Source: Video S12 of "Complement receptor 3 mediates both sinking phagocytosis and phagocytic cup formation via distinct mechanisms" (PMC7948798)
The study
The authors isolate resident peritoneal macrophages from wild-type or knockout mice, add human red blood cells coated with antibody and/or complement, and film in 3D by spinning disk confocal microscopy how the macrophages deal with them.

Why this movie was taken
It is one of several movies of macrophages from Fcer1g/Tyrobp double-knockout mice, which lack two signalling adaptor proteins, the Fc receptor γ chain and DAP12. The red blood cells carry IgM and complement C3b/iC3b; Fcγ receptors do not recognise IgM. Green: macrophage surface, labelled with Alexa Fluor 488 anti-F4/80 antibody. Red: red blood cell cytosol, loaded with pHrodo Red, which brightens as pH falls. Single panel. Z-stacks in this assay were typically taken every 15 s, at 37 °C, in sessions of about 30 min; the exact span of this clip and whether it shows one optical section or a projection are not known. No clock is printed. Scale bar 10 µm.

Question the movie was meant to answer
What happens between a macrophage lacking both adaptors and a complement-coated red blood cell touching it, how do the shapes of both cells change, and how quickly?

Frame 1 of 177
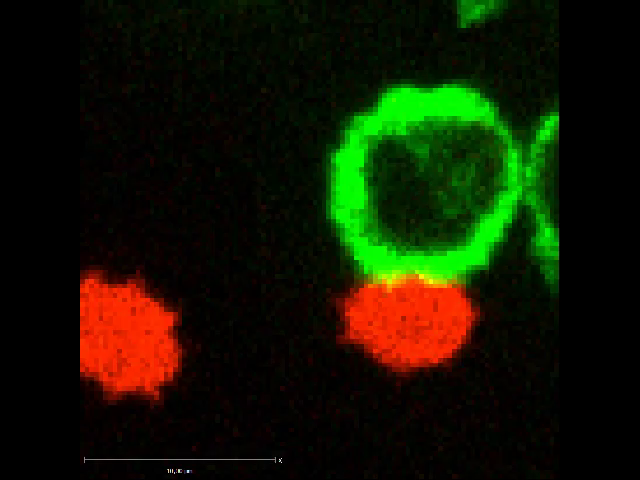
A resident peritoneal macrophage has captured a complement-coated red blood cell but has not begun to enclose it. The C3b/iC3b on the target should be bound mainly by complement receptors such as the integrin CR3 (CD11b/CD18). Ligated CR3 normally links to actin, and the macrophage draws the target in through a cup, seals it in a phagosome and acidifies it. In other work on leukocytes, integrins borrow the ITAM adaptors FcRγ and DAP12 to signal (PMC3796521), which activates the kinase Syk. This macrophage lacks both, and IgM offers nothing to Fcγ receptors, so the experiment asks whether complement receptors can still drive engulfment, and with what speed and shape.

F4/80 outlines a rounded macrophage about 10 µm across, with a continuous surface and a little faint internal signal, possibly endocytosed membrane. The red cell meets it along a face several micrometres wide and looks slightly compressed against it, which suggests firm adhesion rather than a chance touch. No macrophage arms extend along its flanks, and most of it remains outside. The pHrodo in this cell is as bright as in the unattached red cell nearby, so it marks the cytosol here and gives no sign of acidification, although both are near the ceiling of the display, where a small rise would be hidden. A second macrophage abuts the first on the side.

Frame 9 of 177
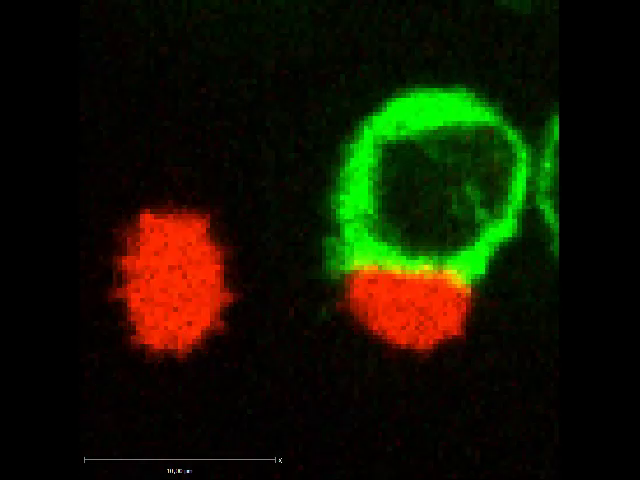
The macrophage is turning a limited contact into a broad adhesive face, the first step toward a phagocytic cup. The F4/80-labelled membrane now spans nearly the full width of the red cell, about 6 µm compared with 5 before. It spread first along one edge of the target, then reached the other, where a faint, thin fold now projects beside the contact. The macrophage's sides are drawn toward these edges, but neither rim yet passes far down the target's flanks.

The red cell's bound face has flattened and its free side tapers, so it is being deformed by adhesion or pulling. The unattached red cell drifts and turns with a spiky outline, showing how firmly the other is held. Probably, C3b/iC3b-bound CR3 is recruiting more receptors along the edge, with actin pushing the membrane outward, so this early spreading apparently does not need FcRγ or DAP12. pHrodo shows no brightening. Each stack is held for three movie frames, so at 15 s per stack this spreading took only about 45 s.

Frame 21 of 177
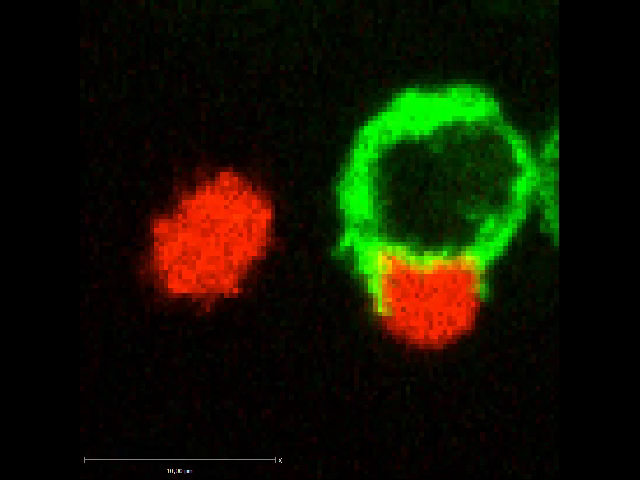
The macrophage has turned its broad contact into a true phagocytic cup. The thin fold beside the target first waved outward, then bent along the red cell's flank and became a close-fitting arm about 3 µm long. A shorter arm followed on the opposite side, so the two rims advance unevenly. The bound face also sits about 0.5 µm deeper in the macrophage, while the free end remains outside.

The red cell narrows between the arms from roughly 6.5 to 5 µm and lengthens slightly, suggesting squeezing as well as inward pull. Probably, actin polymerises at the rims as CR3 engages successive C3b/iC3b, with myosin adding tension. Complement targets are classically described as sinking in with little protrusion (PMC8191298); here arms form without FcRγ or DAP12. pHrodo is unchanged, as expected for an open cup. The change from broad contact to cup took about a minute.

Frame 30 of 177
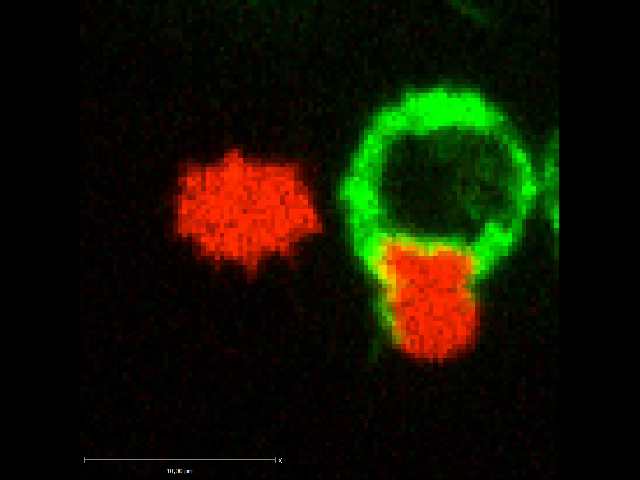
The macrophage is now gripping the red cell around its middle and squeezing it while drawing one end inward. The red cell's bound end moves about 0.7 µm deeper, yet its free end bulges about 0.6 µm farther out, so it lengthens from roughly 5 to 6.3 µm. A waist about 4 µm wide appears late in the interval, level with the rim on the short-armed side. Pulling alone should not push the free end outward, so cytosol is probably being displaced through a tightening cup mouth, perhaps by an actomyosin ring, although a tilt through the optical section could exaggerate this.

The longer arm creeps along its flank to nearly 5 µm, with a faint fringe beyond its tip. The opposite rim thickens without advancing, so the cup becomes more lopsided. Strong constriction evidently does not require FcRγ or DAP12. The cup is still open and pHrodo unchanged. The unattached red cell drifts closer but remains untouched.

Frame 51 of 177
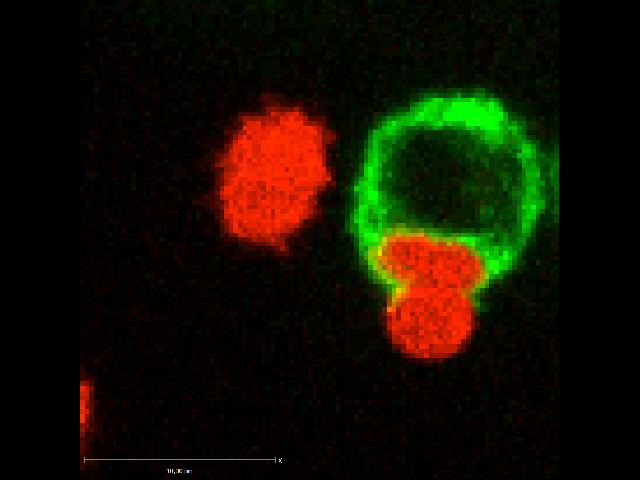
The macrophage has tightened its cup mouth into a collar, pinching the red cell into an hourglass. The captured part spreads from about 4.8 to 5.4 µm wide and pushes nearly 0.5 µm deeper. The part outside rounds into a taut ball. The waist between them is tightest early, at about 3.3 µm, then eases to about 3.6 µm and holds. Cytosol is probably being squeezed both ways through a neck held by contractile actin and myosin, with inward pull favouring the captured lobe.

The long arm, which had run down the free flank, shortens in steps through the interval, leaving F4/80 concentrated at the neck. The opposite rim edges just past the waist, so the cup is now more even. The arm may have retracted, or moved out of the imaged plane.

The red cell's lobes remain joined and pHrodo is unchanged, so no sealing or acidification is evident. Early on, a spike of the loose red cell appears to touch the macrophage's flank for a single stack, about 15 s, and then comes away. It carries the same opsonins, so capture probably needs more than a brief, narrow contact.

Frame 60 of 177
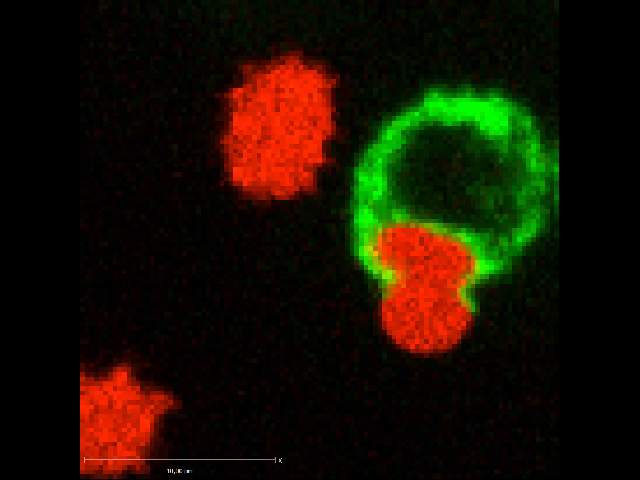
The macrophage holds the red cell in a tight collar, but engulfment has almost paused. The captured lobe moves about 0.5 µm deeper, and the outer lobe and collar shift inward almost as much, so the target is pulled in with its grip rather than being further enclosed. The waist, notched on both sides, stays at about 3.6 µm. Neither lobe clearly grows at the other's expense, so cytosol is probably near a balance between squeezing at the neck and resistance from the stretched red cell membrane.

The rim on the formerly short-armed side now shows a thin F4/80 tongue on the shoulder of the outer lobe, while the other rim stops at the notch. The two sides therefore seem to advance by turns, as local actin growth and retraction would allow.

The outer lobe is smooth, whereas unattached red cells, including one newly arrived, stay spiky; tension probably irons out its membrane. pHrodo is unchanged in the open cup.

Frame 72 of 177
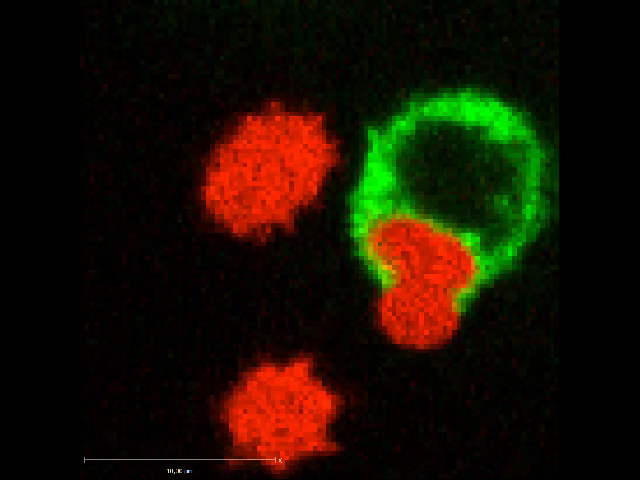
The macrophage has resumed engulfment: the balance at its collar now favours the captured part of the red cell. The outer lobe shrinks steadily, from about 4.8 to 4.2 µm wide, while the captured lobe broadens slightly to 5.5 µm and sits about 0.4 µm deeper. Cytosol is therefore probably passing inward through the neck, although a shift of the imaged plane could account for some of this.

The collar is working unevenly. On the side that had sent out the thin F4/80 tongue, the tongue briefly lies along the outer lobe, then gives way to a shorter, thicker rim, and the notch there moves outward along the target. The opposite notch stays nearly fixed, so the neck becomes oblique. Probably, new CR3 contacts let the rim step forward, then contraction consolidates it, still without FcRγ or DAP12.

A small pointed fold appears on the macrophage's flank facing a loose red cell but makes no evident contact. pHrodo is unchanged, and the cup remains open.

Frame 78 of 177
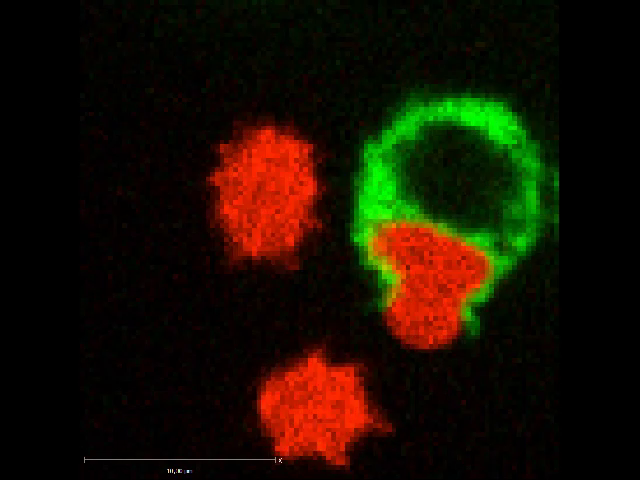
The macrophage is now extending both cup rims past the neck while the red cell's contents keep shifting into the captured lobe. On the formerly short-armed side, F4/80 first lengthens along the outer lobe, then ends in a tip splayed slightly away from it. The opposite rim follows, wrapping a thin F4/80 layer about 1 µm farther, its first clear advance since the long arm lost its outer stretch. Actin probably pushes the edges out, with CR3 fastening them where they meet C3b/iC3b; the splayed tip suggests protrusion can outrun adhesion.

The captured lobe broadens from about 5.5 to 6.2 µm, mainly toward the leading rim, while the outer lobe shrinks to roughly 3.9 µm. The waist stays near 3.6 µm, so cytosol probably flows through an open neck. Neither the bound face nor the outer tip moves appreciably deeper into the macrophage, so this step is advance over the target rather than inward pulling.

The flank fold has disappeared without capturing anything. pHrodo is unchanged in the unsealed cup.

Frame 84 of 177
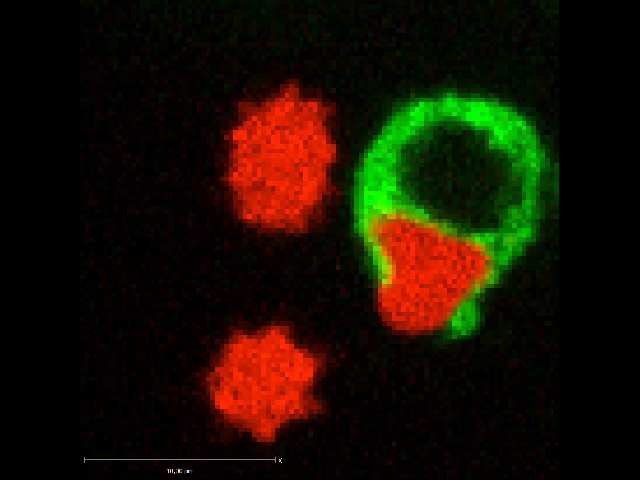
The macrophage now brings in the free end of the red cell while its leading rim pushes against it. The outer tip moves in by about 0.6 to 0.8 µm but the bound face sinks only about 0.3 µm or less, so the target shortens along the engulfment axis rather than being drawn in whole. The splayed F4/80 tip first folds down along the outer lobe and sends a faint film beneath its end. The film then mostly withdraws as the rim thickens into a knob about 1.5 µm across. Probably, the actin-rich sheet gained CR3 contacts, then contracted or ruffled back, although its leading part may have left the imaged plane.

The notch beside this rim disappears and the waist widens from roughly 3.6 to 4.4 µm, turning the hourglass into a wedge. The opposite rim keeps its notch but pulls back late, and the outer lobe bulges toward that less covered side. The collar therefore behaves less like a steadily tightening ring than like rim segments that grip and release independently. pHrodo is unchanged, and the outer end remains exposed.

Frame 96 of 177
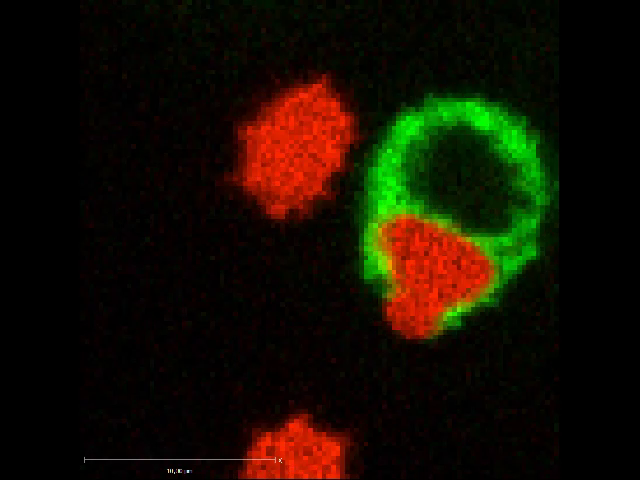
The macrophage is closing over the red cell from both sides while the target stays nearly in place. The knobbed rim flattens early into a close-fitting F4/80 layer that reaches within about 1 µm of the free tip, then mostly holds. The knob was therefore probably folded membrane feeding the next step rather than a lasting retreat. The opposite rim follows: a thin tongue lengthens into the notch while a broad shoulder builds behind it, and the notch moves about 1 µm outward.

The exposed lobe shrinks from about 4 to 2.8 µm wide, with the tightened neck only slightly wider than this. The captured lobe keeps its width and depth, so this phase looks more like rim advance and squeezing than inward pull. Actin probably extends each edge over fresh C3b/iC3b, with contraction behind it, again without FcRγ or DAP12.

A small end remains uncovered and pHrodo is unchanged, so closure is near but not seen.

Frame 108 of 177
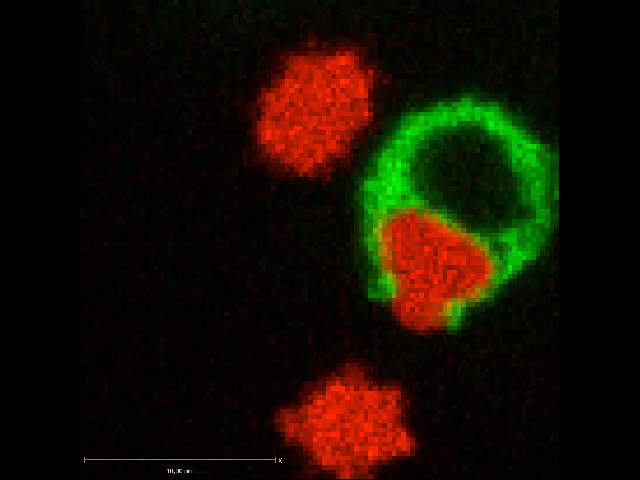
The macrophage is consolidating its cup, bringing both rims into a matching grip around the last exposed part of the red cell. The rims first lie thin and close along the target, partly smoothing the notch beside the trailing rim. That rim then advances about 1 µm and rebuilds a blunt shoulder. Only at the end does the leading rim thicken into a hook level with the free tip, indenting the red cell opposite the other notch.

The opening is still about 2.5 to 3 µm wide, and the outer tip moves in by about 0.5 µm while the bound face sinks slightly less. Much of the shift is therefore the target moving inward, with modest further squeezing. Probably, actin spreads each edge over C3b/iC3b and contraction then gathers it, so the thick rims look like a recurring stage in the advance without FcRγ or DAP12.

A loose red cell passes close to the macrophage's flank without being captured. pHrodo is unchanged and the cup is unsealed.

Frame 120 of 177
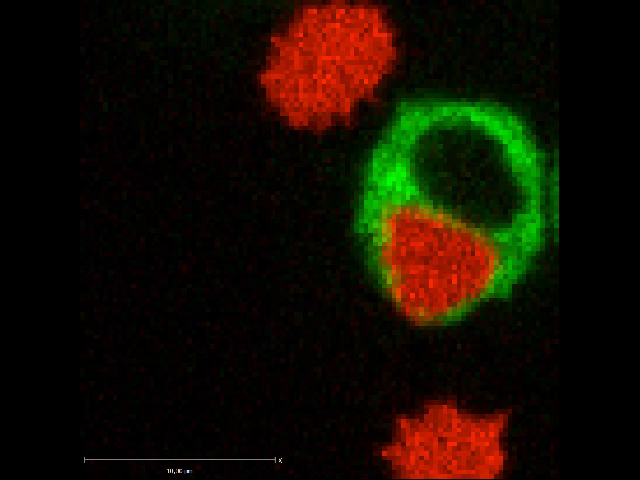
The macrophage has nearly covered the red cell, and as its rims spread the target loses its hourglass shape. The hook and the blunt shoulder flatten first and fastest, becoming close-fitting F4/80 layers. The leading layer then creeps under the free end to the tip, while the trailing one thins down the opposite flank. This again fits thick rims as a recurring stage, with gathered membrane probably feeding the next advance as CR3 meets fresh C3b/iC3b.

The notches fade and the neck widens into a smooth, blunt wedge. The bound face barely moves and the tip retreats only about 0.3 µm, so little of this is inward pull. Constriction at the old collar has probably relaxed, letting cytosol and membrane tension even out, although a shifted imaged plane could contribute.

About 1 µm beside the tip still lacks clear F4/80, so sealing cannot be claimed, and pHrodo shows no acidification. Near-complete coverage has therefore been reached without FcRγ or DAP12. A loose red cell comes very near the macrophage's flank, then moves off uncaptured.

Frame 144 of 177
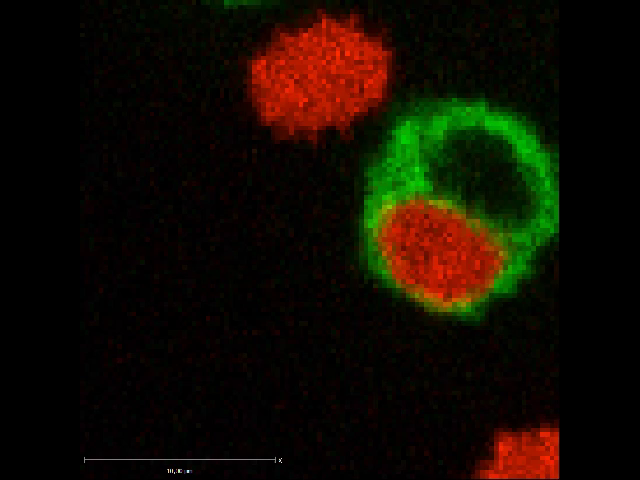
The macrophage has closed its cup in the imaged plane, and F4/80 now surrounds the whole red cell, but it needed two attempts. The rims first creep round until a faint F4/80 layer covers almost all of the blunt free end. They then lose hold: the trailing side of the tip is bare again and the end is drawn into a small pointed nub, while the leading rim stays underneath it. The trailing rim rebuilds a blunt shoulder beside the nub, pinching it, and by the last frames the gap is covered. The slow step was therefore probably holding the trailing rim past the tip; actin pushing over the last C3b/iC3b, then contraction, would explain the quick finish, though a shift of plane could exaggerate the slip.

As the nub vanishes, the distance from the free end to the macrophage's far side shortens by about 1 µm, and the wedge becomes a smooth oval about 6.5 by 5 µm, as expected if local pinching ends and tension evens out. A small F4/80 tuft where the rims met is probably leftover folded membrane.

Complete enclosure in this plane without FcRγ or DAP12 is now visible, but membrane fusion and closure elsewhere are not proven. pHrodo has not brightened, so acidification has not detectably begun.

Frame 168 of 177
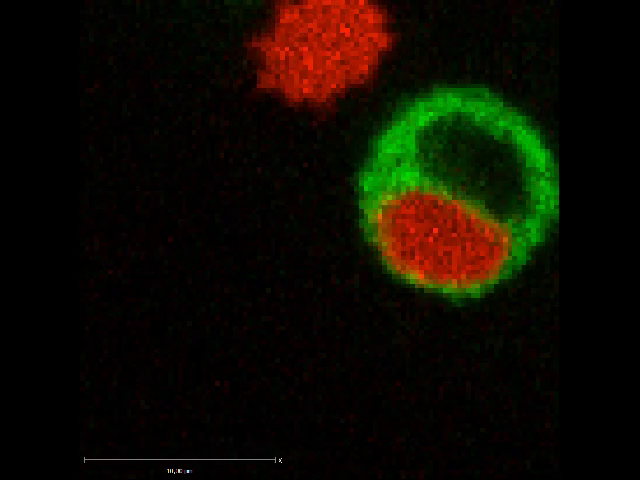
The macrophage now carries the red cell as an internal load and rounds up around it, so the work shifts from closing the cup to settling the new phagosome. This is not a smooth relaxation: early on, the enclosed cell briefly becomes wedge-shaped again, its outer end pushed toward one side under a very thin F4/80 layer. It then rounds off and ends as a broad oval about 0.5 µm shorter along the engulfment axis. Probably, the cortex over the closure site was still contracting or incompletely sealed before tension evened out, although a shifted plane could mimic the wedge.

The F4/80 tuft shrinks to a small point that comes and goes, and the rim over the target is otherwise smooth, consistent with leftover folds being absorbed. Target and macrophage shift together, which fits internalisation. A small spike on the flank appears and withdraws without catching the loose red cells, which drift off.

pHrodo is still no brighter than in free red cells, so acidification has not visibly followed; membrane fusion remains unproven.

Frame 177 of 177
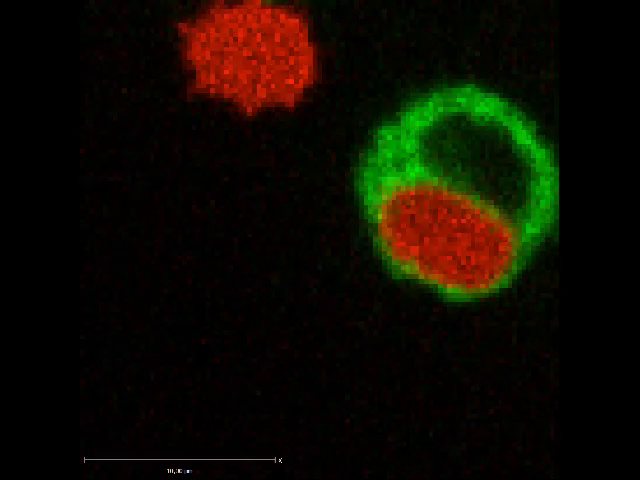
The macrophage keeps the red cell enclosed while its cortex goes on remodelling, so this looks like stable internalisation rather than a passing wrap. F4/80 still surrounds the target, which moves with the macrophage without sinking measurably deeper and stays a broad oval. At the end, a shallow dent appears in its outer side beneath a small F4/80 thickening. Probably, residual actin and myosin are still pressing near the closure site, but a dent seen this briefly could be a shift of the imaged plane. On the flank, a small spike rises and settles into a low shoulder, catching nothing as the spiky loose red cell drifts away.

pHrodo is no brighter inside than in the free cell, so phagosome acidification is not seen before the clip ends. Without FcRγ or DAP12, the macrophage thus progressed from broad adhesion through a squeezing collar to apparent enclosure. With three movie frames per stack and 15 s per stack, that took roughly 12 minutes.

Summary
A macrophage engulfs a complement-coated target by binding C3b/iC3b, spreading its membrane over it and sealing it inside a phagosome. CR3 is probably the main receptor, with actin pushing the rims and myosin tightening them; none of these was imaged. Here an Fcer1g/Tyrobp-null macrophage starts with a red cell already attached (frame 1), broadens the contact (frame 9) and forms a cup with unequal arms (frame 21). Its rims then pinch the red cell into an hourglass (frames 30–51), with the neck tightest near frames 36–39. Engulfment nearly pauses at frame 60, then cytosol seems to shift into the captured lobe as the rims advance by turns (frames 72–108). The neck relaxes into a wedge by frame 120. F4/80 almost covers the free end (frame 126), slips back to leave a pointed nub (129–135), then surrounds the target by frames 141–144. The red cell ends as an internal oval, slightly dented at the last (frame 177). The clip holds 60 stacks, three movie frames each. At the usual 15 s per stack, the cup took just under 2 minutes, the hourglass about 3 to 4, enclosure about 12, and the clip lasts just under 15.

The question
The macrophage lacking both adaptors apparently engulfs the red cell whole, so neither adaptor was indispensable in this encounter. The macrophage changes from a round cell to a lopsided cup, then rounds up around its load, while its F4/80-free interior roughly halves in this section. The red cell changes from compressed disc to hourglass (frames 30–78), wedge (84–135, with a nub at the end) and oval (144–177). The movie shows this sequence of shapes clearly but answers the question only partly. First contact precedes the clip, and sealing is seen in what looks like one optical section, without proof of fusion. With one cell it cannot by itself show whether adaptor loss slows or alters engulfment. The study's other clips hint that it may: another double-knockout macrophage (Video S11) also pinches its red cell into an hourglass and needs at least 12 minutes from contact, whereas a wild-type macrophage (Video S3) raises a cup and covers its red cell about 3 minutes into its clip. Single cells in different views are only suggestive. A commentary on this work describes mostly sinking, often through an hourglass, when ITAM signalling is lost (PMC8191298).

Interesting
1. The rims repeatedly thicken, flatten and advance, often alternating between sides (frames 78–144), and once lose ground just before closure (129–135). This could be a local cycle of protrusion, adhesion and contraction. Moderate confidence; shifts of plane could contribute. Test with LifeAct and labelled myosin II in full 3D, with and without blebbistatin.

2. The enclosed red cell shows no pHrodo rise through frame 177, about 3 minutes after apparent closure; it is a few per cent dimmer than the free cell that stays in view throughout. Both labels dim, probably by bleaching, and that long-resident cell is the fairest reference, because a later arrival is brighter. Fusion may be incomplete, acidification may come later, or haemoglobin and an intact red cell membrane may buffer the dye. Confident of the absence late in the clip, where the display is not saturated, but not of the cause. Test with longer filming, a membrane-impermeant dye to probe closure, and bafilomycin.

3. Loose red cells pass close without capture, although small spikes form on the macrophage's flank, and one red cell spike appears to touch it for a single stack (frame 33). Receptors may be locally unavailable, opsonin may vary between cells, or the contact may be too small or brief. Low confidence. Test by pressing red cells of measured C3b/iC3b density onto different macrophage faces with a micropipette, with and without CR3 blockade.

